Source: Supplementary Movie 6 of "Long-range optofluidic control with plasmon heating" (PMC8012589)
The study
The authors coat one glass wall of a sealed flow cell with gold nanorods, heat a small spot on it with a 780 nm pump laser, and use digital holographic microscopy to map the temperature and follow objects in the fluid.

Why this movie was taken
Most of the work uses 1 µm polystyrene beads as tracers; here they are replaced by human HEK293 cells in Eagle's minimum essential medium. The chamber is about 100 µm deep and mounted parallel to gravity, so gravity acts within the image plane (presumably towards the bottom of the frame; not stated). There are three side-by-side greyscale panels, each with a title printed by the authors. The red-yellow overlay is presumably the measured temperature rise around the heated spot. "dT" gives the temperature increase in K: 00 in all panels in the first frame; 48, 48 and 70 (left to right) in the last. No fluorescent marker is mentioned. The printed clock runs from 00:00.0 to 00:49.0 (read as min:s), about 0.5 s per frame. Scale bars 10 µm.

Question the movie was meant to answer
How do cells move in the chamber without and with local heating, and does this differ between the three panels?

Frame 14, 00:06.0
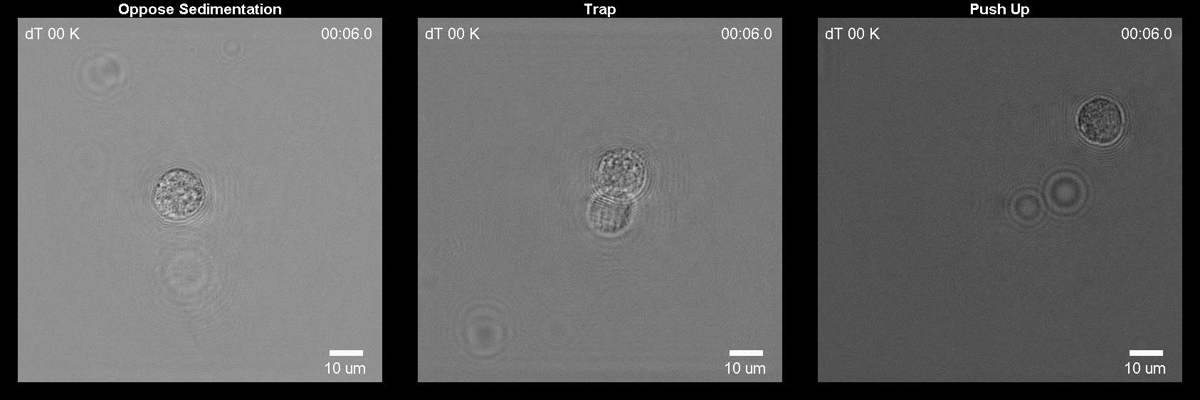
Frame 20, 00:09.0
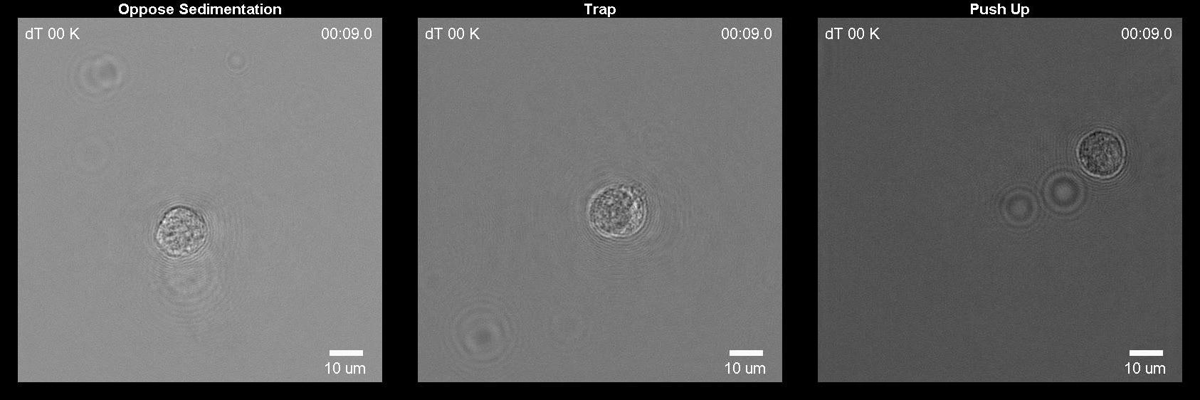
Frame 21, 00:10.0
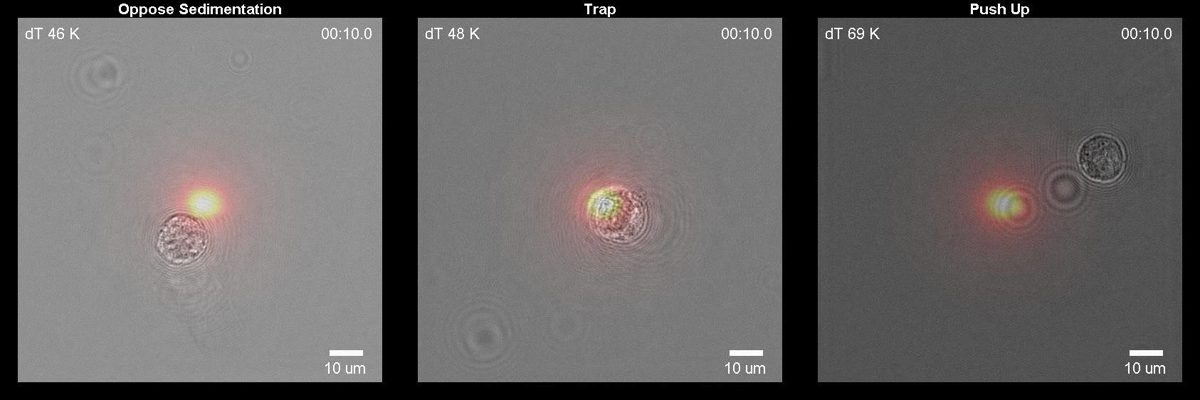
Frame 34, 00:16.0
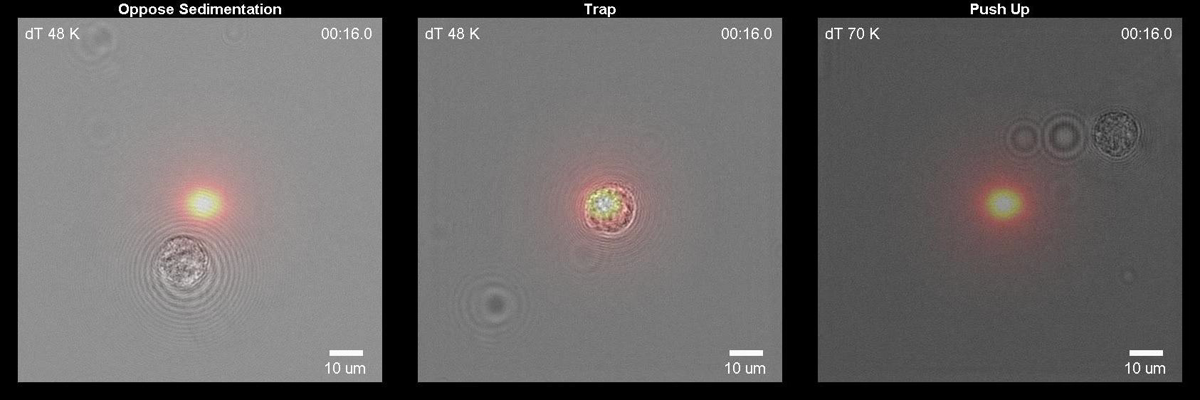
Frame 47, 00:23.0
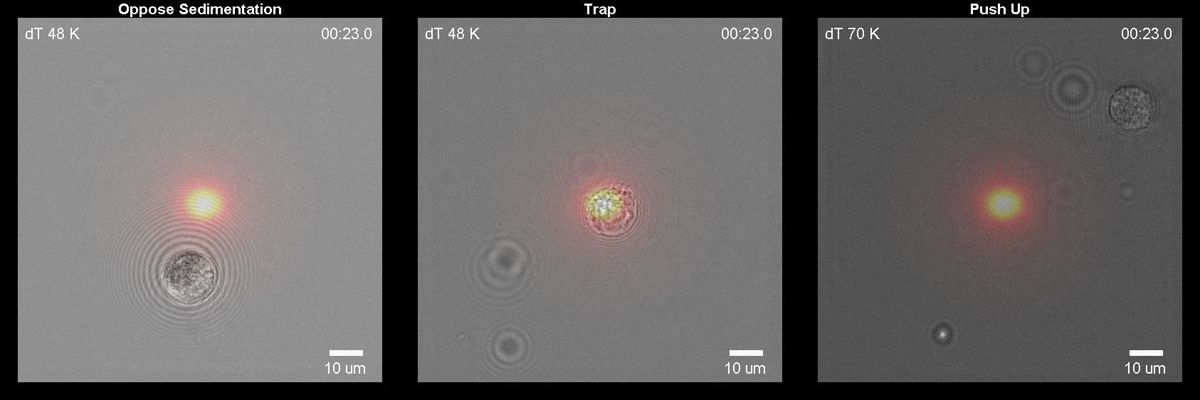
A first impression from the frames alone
The two cells' rims change contrast in opposite senses, a possible sign of a depth-wise roll. Seen: the Oppose Sedimentation cell has a thin dark rim before heating (frames 9-20), passes through a strongly ringed phase (32-49), and has a bright rim from about frame 54. The Push Up cell does the reverse, from a bright rim before heating to a dark, uneven rim from about frame 54. Established: phase objects can reverse edge contrast when they cross the focal plane. Inference: the cell below the heat and the cell above it may be moving in opposite depth directions. A convection roll beside a heated vertical wall would do this, with fluid drawn toward the wall below and carried away above. The notes treat focus as a nuisance, but it may carry the missing third dimension of the flow. Frame-by-frame numerical refocusing could weaken this reading.

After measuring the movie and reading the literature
Two cell rims flip oppositely after local heating
After local heating one cell's outline turns from bright to dark and another's from dark to bright, which could mean a few micrometres of drift through focus in opposite depth directions, but this rests on one cell each way, and the striking ringed phase in between belongs to a fixed point in the image and not to the cell.

The test that would decide this, refocusing the raw holograms to measure each cell's depth, cannot be run on this movie. There is also no unheated control, and whether the Oppose panel was refocused could be checked only to about frame 28.

A suspended cell acts as a weak lens, so its outline is bright on one side of focus and dark on the other. The first reader saw two cells change in opposite senses and proposed opposite movement in depth. The end states are confirmed in both cells, one in each direction. The Push Up rim is bright and steady before heating (1.26-1.32), neutral at frames 36-39 and dark (0.74) at frames 52-55. The Oppose rim is dark in frames 9-20 (0.83-0.93) and bright from frame 54 (1.08-1.14). A propagation model gives both appearances with a shift of a few micrometres through focus.

Two corrections follow. The ringed phase is not the cell defocusing: the rings stay on one fixed point while the cell sinks through it, and they hide the moment when the Oppose rim reverses. Each panel also appears divided by the average of its own 100 frames. In Trap this probably makes the motionless second 'cell' seen before heating, a negative imprint of the later trapped cell. The two moving cells' flip survives undoing the division. The Trap cell ends dark, like Push Up, but its early rim is not reliable.

Opposite depth drift is the best reading, at about 60%. A neighbour's constant rings argue against refocusing in Push Up. But that constancy also counts against a broad stream in depth: 3 of 3 neighbouring out-of-focus objects show no visible depth change, although rings far from focus are less sensitive. The late Push Up rim is uneven, so a change of the cell itself is possible.

The cause is untested. The authors' bead maps show flow away from the hot wall over the spot and weak return around it, ascribed to thermophoresis and thermo-osmosis, with convection excluded along that axis. The Trap cell would fit and the Oppose cell fits weakly; the Push Up cell, about 33 um away, lies where the map shows little outflow. A single roll, in below and out above, gets about 15%.

The paper says only that cells behave like beads but sediment. Depth circulation around a heated spot, seen through focus, is known. What is left is a hint from one cell each way.

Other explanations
1. Heat-induced change of the cell (swelling, blebbing, refractive index), about 12%: for, the uneven late Push Up rim; against, rim and interior invert together and Oppose goes the other way. Not separately tested.
2. Depth drift unrelated to heat (tilt, sedimentation, initial settling), about 15%, mainly for Oppose: its pre-heat baseline is short and variable and no unheated control exists; against in Push Up, a steady pre-heat rim.
3. Frame-by-frame refocus, about 8%: possible by holography; against, constant neighbour rings in Push Up to frame 56 and in Oppose only to about frame 28. Untested in Oppose when its rim is bright.
4. Mean-normalisation, under 5% for the two moving cells: empty-frame division leaves the flip. It does distort Trap.
5. Thermal lens of warm water, under 5%: the phase shift shown by the authors is only about 0.5 rad, and the change is gradual at constant temperature.
6. Ringed phase as a strongly defocused cell: not supported, as the rings are fixed in the frame. A static out-of-focus scatterer hidden by the mean is a guess; it was not identified.

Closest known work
Nearest, opened: PMC8012589 (source), 3D bead velocity with outflow from the hot wall and weak return around it; same chamber type and orientation (50 um deep in that figure), but no depth for cells. PMC7644619 (opened, passages): laser-heated chamber about 100 um high; by changing focus, some beads were seen to be drawn in, redirected up and carried out; Jurkat cells were also manipulated; horizontal chamber, nanotube heater. PMC8813924 (opened, passages): thermo-osmotic inflow along heated gold with a convection-like pattern; nano-objects. PMC9334364, PMC11390135 (search abstracts only): holographic 3D tracking is standard. Left as new: only a rim-based hint, in 1 cell each way, that sedimenting cells shift in depth near the spot.

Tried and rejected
Ring phase as cell defocus: not supported. Spliced or duplicate frames: frame-to-frame differences even apart from heat onset. Failed measurements not used: Oppose track in a check (locked onto the hot spot; redone); Trap centre about 40 px too low in checks (so the -0.73 of a check covers part of the cell only; redone); pre-heat rim of the falling Trap cell (the track moved up while the cell fell); Oppose neighbour after frame 28 (lost); Oppose profiles after frame 90 and Push Up after frame 60 (tracking drift or panel edge). A check returned nothing and was rerun as a check. Absolute depth was not attempted.

